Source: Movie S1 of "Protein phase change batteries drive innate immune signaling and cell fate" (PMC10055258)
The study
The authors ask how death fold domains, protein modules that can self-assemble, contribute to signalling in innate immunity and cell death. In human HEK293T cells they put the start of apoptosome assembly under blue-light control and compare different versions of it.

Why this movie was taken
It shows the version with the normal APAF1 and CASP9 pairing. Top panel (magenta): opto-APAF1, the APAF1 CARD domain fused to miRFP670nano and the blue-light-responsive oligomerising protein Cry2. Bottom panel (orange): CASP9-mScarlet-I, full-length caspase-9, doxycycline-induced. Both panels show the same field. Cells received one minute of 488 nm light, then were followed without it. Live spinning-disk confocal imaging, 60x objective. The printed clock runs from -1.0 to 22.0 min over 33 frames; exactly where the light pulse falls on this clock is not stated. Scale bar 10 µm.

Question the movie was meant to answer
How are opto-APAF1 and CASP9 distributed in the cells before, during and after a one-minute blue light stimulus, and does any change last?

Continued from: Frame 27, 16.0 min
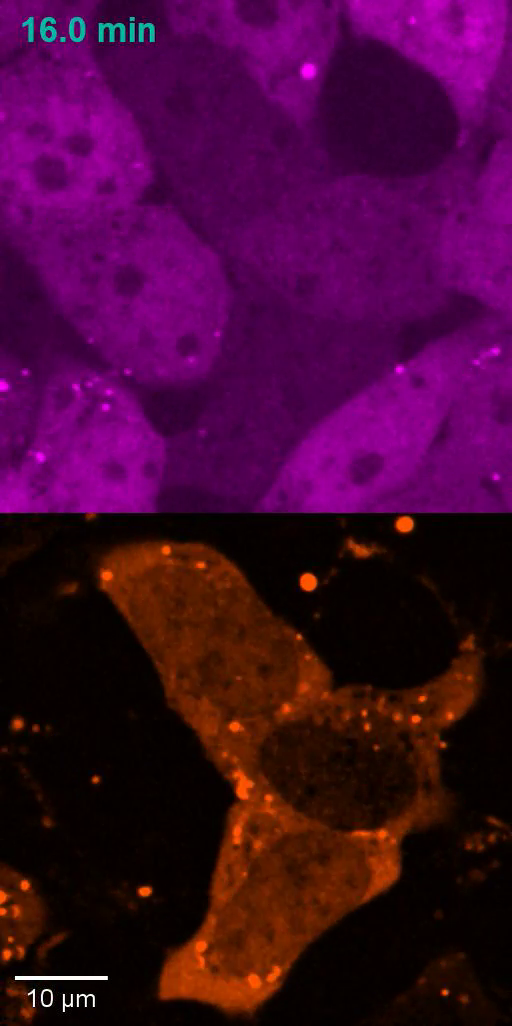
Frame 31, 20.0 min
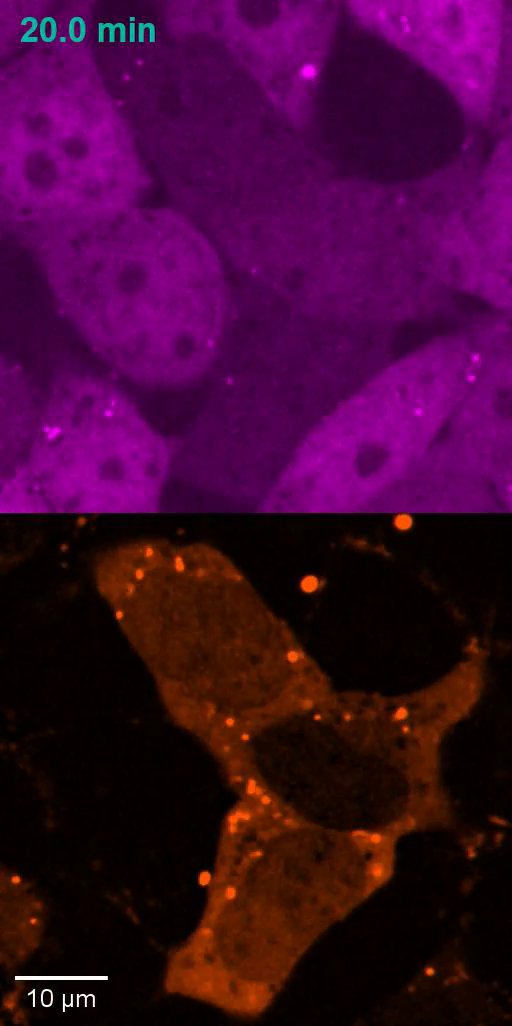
CASP9 has settled back into its soluble state, and nothing rebuilds the assemblies during these four minutes. All three CASP9 nuclei stay nearly even, and opto-APAF1 remains diffuse through most of each cell, as expected if CASP9 cannot sustain a spreading assembly once Cry2 lets go of the seed. Diffuse CASP9 dims slowly while opto-APAF1 does not, which is probably bleaching of the tag.

The puncta that remain are cytoplasmic. The brighter ones fall from about 55 to 45 and then level off. They shift between minutes, around the CASP9-poor nucleus and where the cells meet, as moving organelles would. At 20.0 min about a quarter of them match faint opto-APAF1 specks, including some at the upper cell's tip and others in the CASP9-poor cell, about five times what chance overlap would give. Before light almost none did, so these are not simply the old puncta. They could be small surviving co-assemblies, or co-assemblies that lysosomes or autophagic vesicles have taken up; the movie cannot separate the two.

The cells remain spread, without blebbing, so this brief clustering has not caused visible death so far.

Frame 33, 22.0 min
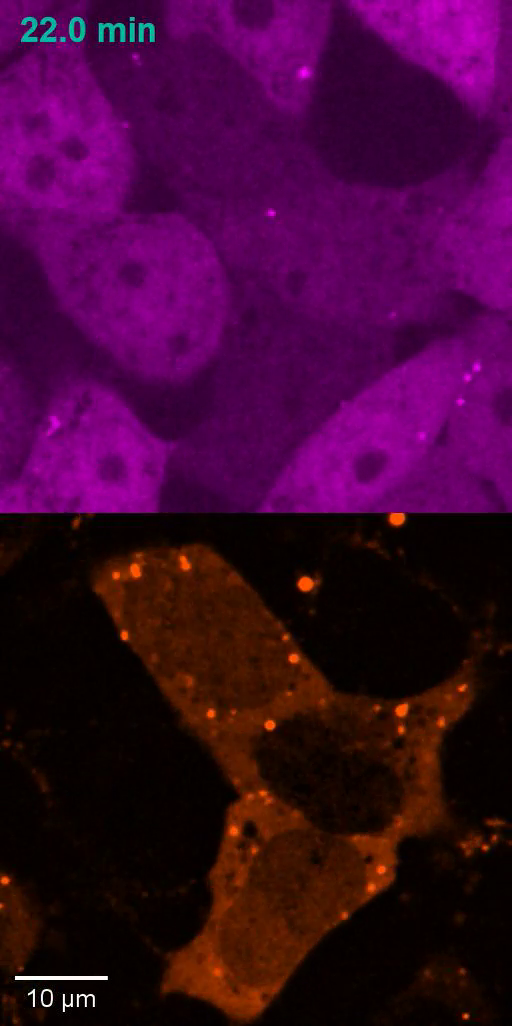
The light-induced response has largely ended: CASP9 and opto-APAF1 stay mostly soluble. All three CASP9 nuclei remain nearly even, including the CASP9-poor one, so CASP9 has left no visible self-sustaining assembly there.

The remaining cytoplasmic puncta still rearrange. The lumpy group where the cells meet is reduced to a few small specks by 22.0 min, but one step cannot separate dissolution from movement out of focus. A bright punctum beside the CASP9-poor nucleus now clearly carries both proteins, as do several in the upper cell. About a quarter of the brighter CASP9 puncta share opto-APAF1, whereas before light almost none did beyond chance. A small residue of the response may therefore persist, either as co-assemblies or as material taken into vesicles.

Overall, CASP9 joined the seed within seconds, lost its foci about two to four minutes later than the seed did, and then largely dispersed. CARD contacts probably slow disassembly without making it self-perpetuating. The cells remain spread without blebbing; caspase activity was not reported, so brief activation below the threshold for death remains possible.

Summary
In cells, APAF1 gathers caspase-9 through CARD-CARD contacts so that crowded caspase-9 becomes active. Here Cry2 oligomerisation supplies the trigger. At -1.0 min opto-APAF1 and CASP9 were mostly soluble, with a few puncta. Between 0.0 and 0.3 min both condensed into many foci, which coarsened to 1.0 min as the soluble pools drained; diffuse CASP9 fell to about half in the two cells with nuclear CASP9. Opto-APAF1 also clustered in neighbours without detectable CASP9.

From about 3.0 min opto-APAF1 returned to solution, as expected if Cry2 reverts in the dark, and had lost half of its focus contrast by about 4 to 6 min. CASP9 followed gradually: its foci were fading by 6.0 to 7.0 min and had lost half of their contrast by about 7 to 8 min in two cells and 9.5 min in the CASP9-poor nucleus. CASP9 foci still carried some opto-APAF1 on average during this time, so the lag does not show that CASP9 holds itself together. Most small foci were gone by 13.0 min, and the larger co-assemblies by 16.0 min. At 22.0 min both proteins were largely soluble again, apart from cytoplasmic puncta. The cells stayed spread without blebbing.

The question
Before light (-1.0 min) both proteins were mostly diffuse. During the probable pulse (0.0 to 1.0 min) they formed foci in cytoplasm and nuclei, many of them shared in the CASP9-expressing cells. Afterwards opto-APAF1 dispersed first (mostly 3.0 to 9.0 min) and CASP9 two to four minutes behind it (mostly 6.0 to 13.0 min). Most of the change did not last: by 22.0 min the nuclei were nearly even. In contrast, with CARD9's CARD as the light-driven seed, BCL10 polymers kept growing after the seed dissolved (PMC9342958), and in this study's companion movie opto-NLRC4 clusters keep growing after the pulse. The CASP9 pairing shows no such run-on growth.

The movie answers the distribution question clearly and the persistence question mostly. About a quarter of the brighter remaining CASP9 puncta hold opto-APAF1, against almost none before light, so a small residue may persist as co-assemblies or inside vesicles. The exact light timing is inferred. The CASP9 signal also brightens by about half between 2.0 and 3.0 min, even outside cells, probably from a change in recording settings, so focus size and brightness cannot be compared across that step. Caspase activity, oligomers below resolution and events after 22.0 min are not addressed.

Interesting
1. CASP9 foci outlast their seed by two to four minutes, most clearly in the CASP9-poor nucleus. The delay could act as a short memory of the trigger. I am fairly sure of the lag, but not of its cause: opto-APAF1 stays detectable on average at the nuclear CASP9 foci until about 10.0 min. Test: photobleaching recovery of both proteins, with CARD-interface and catalytically dead CASP9 mutants.

2. In the CASP9-poor nucleus foci stay small, about 0.7 µm across against 1 µm in the cytoplasm at 1.0 min, while the brightest cytoplasmic co-assemblies retain seed until about 15.0 min. Chromatin may limit merging, and size may set how long seed is kept. Moderately sure; focal position affects apparent size. Yet the small CASP9 foci in the CASP9-poor nucleus outlasted those of the upper and lower cells, so size is not the only control; more seed relative to CASP9 there could contribute. Test: volumetric tracking of foci, with each protein targeted to one compartment.

3. One nucleus remains CASP9-poor from -1.0 to 22.0 min, whereas its two neighbours hold more nuclear CASP9. Tagged CASP9 may cross the nuclear envelope slowly, with nuclear stock perhaps acquired at mitosis. The difference is clear; the explanation is a guess. Test: follow divisions after doxycycline, bleach the nuclear pool, and block nuclear export.

